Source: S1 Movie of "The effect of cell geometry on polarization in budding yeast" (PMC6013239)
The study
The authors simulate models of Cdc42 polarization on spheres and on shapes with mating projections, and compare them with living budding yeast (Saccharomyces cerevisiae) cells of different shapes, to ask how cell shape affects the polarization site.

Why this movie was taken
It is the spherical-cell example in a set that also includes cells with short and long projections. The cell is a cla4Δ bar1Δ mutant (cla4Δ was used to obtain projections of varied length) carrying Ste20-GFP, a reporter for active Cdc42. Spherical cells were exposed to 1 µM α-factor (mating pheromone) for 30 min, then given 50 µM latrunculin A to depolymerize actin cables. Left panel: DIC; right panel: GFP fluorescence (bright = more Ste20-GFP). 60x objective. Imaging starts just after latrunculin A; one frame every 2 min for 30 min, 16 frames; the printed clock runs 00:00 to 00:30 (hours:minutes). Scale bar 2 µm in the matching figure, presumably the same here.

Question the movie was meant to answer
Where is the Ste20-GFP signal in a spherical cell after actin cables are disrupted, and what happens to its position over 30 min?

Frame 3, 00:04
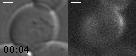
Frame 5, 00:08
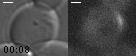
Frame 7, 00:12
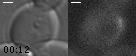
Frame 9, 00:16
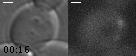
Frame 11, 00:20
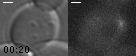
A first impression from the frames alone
The patch sits inside the outline while fading and moves outward during recovery, hinting at an excursion off the cell's equator. Seen, by eye: between 00:00 and 00:08 the bright band moves slightly inward while the flank outline moves slightly outward. It stays set back through about 00:16, then moves outward by roughly half a micrometre by 00:30, as the signal strengthens. The notes measured sliding along the flank, not this radial component. Inference: a patch on a sphere that slides above or below the imaged equator would appear both inset and dimmer, then return outward and brighten. 'Staying in place' may therefore partly hide wandering along the optical axis, which would change the answer to the movie's question. Alternatives are residual outward growth, cell rotation, or a registration offset between the panels.

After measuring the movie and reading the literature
Patch inset is real but separate from fading
In the one round cell filmed, the bright polarity patch ends up further inside the cell outline, but this happens mostly before it fades and is hardly undone as it recovers, so it is not good evidence that the patch left the imaged plane and came back.

Depth was not recorded in this movie, so the proposed trip of the patch off the equator cannot be tested directly. What can be tested is whether inset and brightness change together, in one of one spherical cell. Mostly they do not.

The setback itself is seen. Three measures put the patch about 1.6-2.5 px further inside the DIC outline after the first 8 min. It then stays there. As the signal recovers, the patch moves out 2.1-2.3 px, but the flank moves out about 1.75 px with it, so little inset is regained. Most of the inset arises while contrast is nearly flat; contrast then falls from 57 to 26 and returns to 64 with inset at 6.3-6.9 px. Injected shifts were recovered almost exactly. Compared with Fig 7B, the outward motion is about 0.23 um, half the first estimate.

Some numbers point the other way. Over all frames inset and contrast correlate negatively (rho -0.67), and frames 7-9 are up to 0.45 px more inset than the frames around them. In S2 a fading tip also looks progressively inset, although there the signal becomes too faint to locate.

The early setback is probably mostly instrumental: the far side of the cell also shifts in DIC and the flank band thickens. Panel offset is not proved, and the patch arc shortens at the same time, so some real change is likely.

The fade looks like real loss and regain of Ste20-GFP. Radial width is the same at the dimmest frame as before the fade, whereas an optical model of a small cap tilted enough to give that dimming predicts nearly double width and 0.7-1.8 px more inset. The integrated signal also falls and recovers, but the model shows this does not separate loss from tilt. S3 gives only measure-dependent support.

The model also shows that inset is a weak detector: a modest excursion, under about 1 um, barely changes it. Such a movement on top of a real fade remains possible (about 25%; 12% that it matters as a finding). Z-stack tracking, as in PMC9027094, would decide.

The source compares caps at 0 and 30 min and reports no inset, fade or depth (Fig 7). The excursion reading is not supported. What is left is a caution: in this cell, called stable, the patch also moved about 17 degrees along the flank, and stability was judged without depth.

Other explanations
R1. Excursion off the equator and back as main cause of inset and dimming, about 8%. FOR: negative inset-contrast correlation (rho -0.67 over all frames); +0.2-0.45 px inset in frames 7-9, within the model range for frames 8-9. AGAINST: most inset came before dimming; it did not reverse. With a small cap (20 degrees half-angle, near the measured 24-39 degree arc), dimming to about 0.45 should add about 0.7-1.8 px and nearly double radial width; frame 10 shows about -0.1 px and no widening, frames 8-9 at most about 12% wider than frame 16.
R2. Modest excursion (under about 1 um) added to a real fade, about 25%. The model changes inset by under about 0.5 px up to 20 degrees tilt for small caps and 30 degrees for larger ones, so this is not excluded.
R3. Focus or stage drift as cause of the fade, about 10%. DIC sharpness is steady in frames 6-16 (23.6-27.1), but DIC and GFP focus need not match.
R4. Cell rotation: patch angle changes about 17 degrees (-21 to -5); not separable from sliding along the cortex.
R5. Real inward movement of the early patch, about 1 px (0.1 um): not separable from drift.

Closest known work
Nearest: PMC9027094 (opened), which tracks mating-yeast polarity sites as 3D centroids from 15-slice z-stacks every 2 min. Same organism and cadence; differs in Spa2 marker, partner cells, and no LatA in the passages read. It supplies the measurement missing here.
PMC5106388 (opened): LatA disperses an active-Cdc42 reporter from fission yeast tips through Sty1; its authors see no direct budding yeast counterpart.
PMC8315557 (opened): simulated cluster mobility.
PMC2440520 (opened): first steps of polarized growth under LatA on exit from quiescence, over hours.
Left as new: nothing established; only a caution about single-plane scoring.

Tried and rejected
GFP body registration: too noisy. Integrated excess as a defocus test: not decisive. Outline registration near contacts (-50, 40-80 degrees): jumps of 2-4 px in the early interval, not used. S3 as support for fade and recovery: measure-dependent. Tip maximum goes 59, 37 (frame 4), 76 (frame 12), but the axis measure goes 38, 16 (frame 7), 30 (frame 11), 16 (frame 15), so I no longer lean on it; S3 DIC sharpness is steady. S2 tip: inset rises as it fades (rho -0.90), which looks like the first reader's pattern, but from frame 7 the peak is only 2-25 units above the cytoplasm and the site is moving elsewhere, so the maximum drifts inward. This is also a warning that faint patches can look inset. S2 outline moves several px on the new-site axis (drift not separated).

